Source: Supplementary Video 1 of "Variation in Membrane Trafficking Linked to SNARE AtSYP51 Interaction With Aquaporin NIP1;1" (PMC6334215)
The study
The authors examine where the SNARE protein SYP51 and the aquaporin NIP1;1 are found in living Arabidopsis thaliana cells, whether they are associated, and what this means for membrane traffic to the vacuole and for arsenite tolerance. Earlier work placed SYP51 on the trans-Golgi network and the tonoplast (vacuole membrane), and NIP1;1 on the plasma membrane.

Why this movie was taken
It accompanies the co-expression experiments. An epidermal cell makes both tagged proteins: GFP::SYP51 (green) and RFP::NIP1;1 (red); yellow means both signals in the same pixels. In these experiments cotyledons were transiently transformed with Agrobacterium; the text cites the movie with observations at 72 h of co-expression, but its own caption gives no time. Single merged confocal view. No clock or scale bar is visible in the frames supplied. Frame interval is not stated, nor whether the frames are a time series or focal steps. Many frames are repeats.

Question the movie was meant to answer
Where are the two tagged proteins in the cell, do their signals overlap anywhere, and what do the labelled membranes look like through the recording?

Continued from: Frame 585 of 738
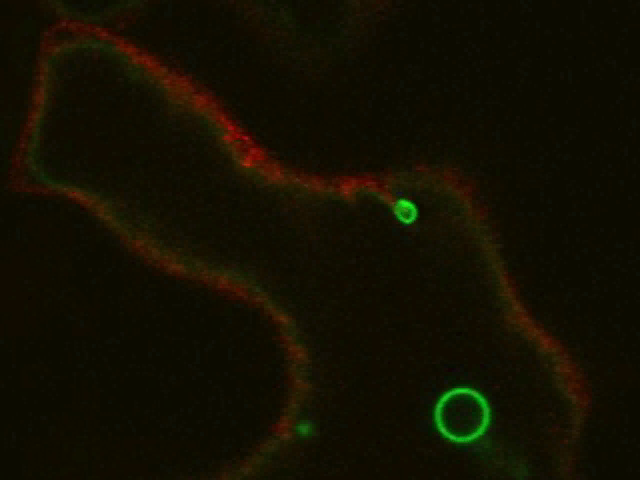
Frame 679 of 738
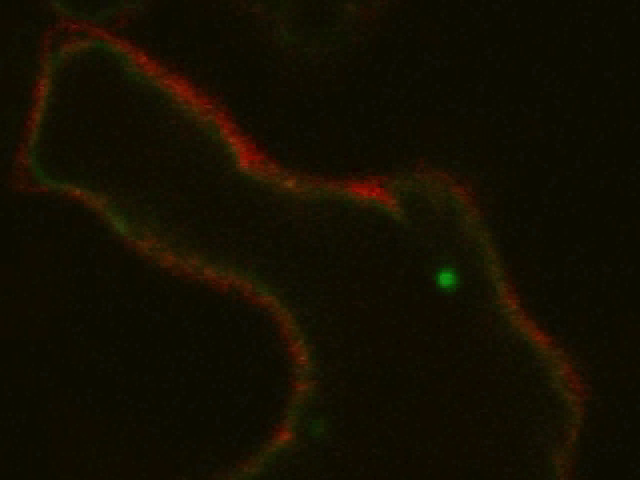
Membrane reappears on the leading side of the large SYP51-rich sphere. The haze ahead of it sharpens into a strand with brighter SYP51 spots, one touching the sphere, and weak NIP1;1 farther along. This is the side where its earlier attachments were lost, so they were probably out of the section rather than fused into the sphere, although this could be another strand. The sphere then leaves the field with a crisp rim at its full width.

The small SYP51-rich ring is pulled about three and a half of its own widths into the vacuole, and its link to the cortex is lost from view. At first it lags well behind the sphere on nearly the same heading, as a tether resisting the same pull could explain. It then advances faster as the strand thins, slows briefly, and is fastest after the link has gone, leaving a tapered cortical stub aimed at it. That order fits a neck giving way. However, the ring also dims to a filled, blurred spot, so ring and strand may both have left the focal plane and release is not proven.

NIP1;1 gathers as a wedge at the stub's base while the departing membrane stays poor in it. This supports NIP1;1-bearing material belonging to the neck or nearby cytoplasm, not the bulb. The other NIP1;1-rich pocket sharpens again, and the opposite knob nearly vanishes, probably by leaving focus.

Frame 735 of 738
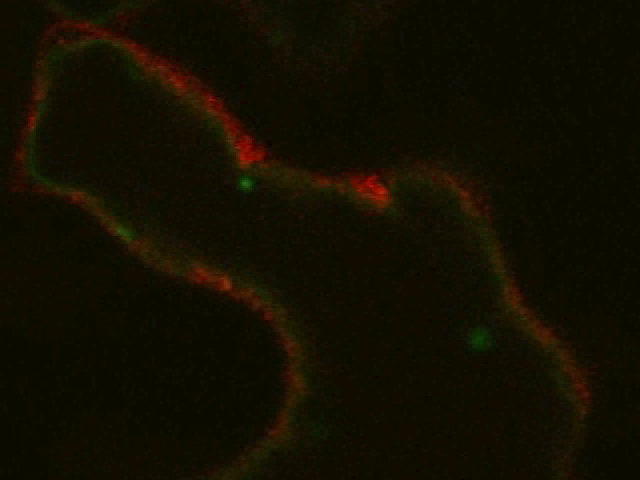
The SYP51-positive body pulled from the cortex travels about three more of its own widths through the vacuole, quickly at first, almost stopping, then speeding up again. It stays NIP1;1-poor and dims steadily, so it is probably sinking out of focus. The stub it left behind loses its taper and rounds up into a NIP1;1-rich knob, as recoil after a neck breaks would look. However, the cell's margins draw back outward late in this stretch, recovering about a third of their earlier shift, so the section is changing again and the stub could simply be cut elsewhere. Release remains unproven.

A second, smaller SYP51 spot emerges at the inner surface of the other NIP1;1-rich pocket. It brightens over a few scans, moves between two and three of its own widths along and away from the pocket, and dims. The pocket behind it sharpens into a wedge, repeating the first site's pairing. It appears as the section starts to return, so a body entering focus is likelier than new budding. On the opposite cortex a faint SYP51 patch lies flat along the tonoplast, some way from where either knob was, so it may be a different fold; neither knob clearly returns.

Late in the recording, SYP51 marks mobile membranes within the vacuole, NIP1;1 stays mainly cortical, and overlap was strongest in the earlier mixed clusters.

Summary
The central vacuole fills this pavement cell and presses the cytoplasm into a thin cortical layer. NIP1;1 mainly follows the cell margin, and SYP51 forms a faint line inside it, probably tonoplast. SYP51 is much stronger on smooth hollow spheres, probably tonoplast-derived bulbs, and shares irregular clusters with NIP1;1 (frame 1).

From about frame 127 the second sphere leaves the cortex and crosses the vacuole, exiting the field by frame 387. The large sphere first moves with a small ring and a mixed cluster (frames 93–349). The chain then folds up, and its attachments blur from view by frame 483. The sphere travels on at an uneven pace. A strand with SYP51-rich spots reappears on its leading side (about 591–613), and it leaves between frames 609 and 679.

A cortical SYP51 fold becomes a ring (frames 543–563), stretches a strand (585) and moves off (679). A NIP1;1-rich knob remains at the cortex (735). From about frame 525 to 577 all the cell margins draw inward, and they partly return after 705, so the section probably shifted in depth. That could explain several late appearances and losses, and neither fission nor fusion is proven. The frame interval is unknown.

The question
The movie answers this partly. NIP1;1 is mainly cortical, whereas SYP51 marks a faint inner line and, more strongly, smooth spheres and rings with little NIP1;1 (frames 1, 247, 349, 525). The signals overlap most convincingly in irregular clusters, especially beside the large sphere (frames 1, 247, 349), and more weakly at the cortical neck (543–585). The labelled membranes look like hollow bulbs, packed vesicles or folds, and strands, and many are mobile.

Overlap at the cortex is weak evidence, because plasma membrane and tonoplast lie too close to resolve. One merged view cannot show binding or identify the clusters, and without single-tag controls bleed-through and overexpression effects remain possible.

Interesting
1. Membranes that appear to touch hold different protein mixtures: the rings stay NIP1;1-poor beside mixed clusters (frames 247–349, and again on the opposite cortex at 325). This could mean a diffusion barrier, or separate compartments merely docked together. I am confident of the pattern, not the cause. Photobleaching a ring while imaging the cluster, plus electron microscopy, would test continuity.

2. The spheres' rims are roughly eight to ten times as bright as the tonoplast line as displayed, although blur and sloping walls dim that line. In other Arabidopsis work, bulbs have multiple membrane layers, and bulbs three or more times brighter than the tonoplast have been linked to GFP dimerisation, against about twofold for spheres seen with a non-dimerising GFP (PMC4411111). Doubled membrane alone therefore seems too little, and an artefact is plausible; I am moderately sure they are bulbs. Monomeric tags, native-promoter SYP51 and an independent tonoplast marker would test this.

3. Two spheres and a ring cross the vacuole unevenly along similar headings, and the second sphere and the large sphere's chain both speed up severalfold between about frames 221 and 325. NIP1;1-rich material gathers where the ring's strand meets the cortex. Streaming cytoplasm may pull hidden tethers, or sap may flow; the ring and large sphere did not keep the same pace later, which weakens a single shared flow. The motion is clear, but its cause is a guess. Fast z-stacks, latrunculin B to depolymerise actin, and an ER marker for the pockets would help.

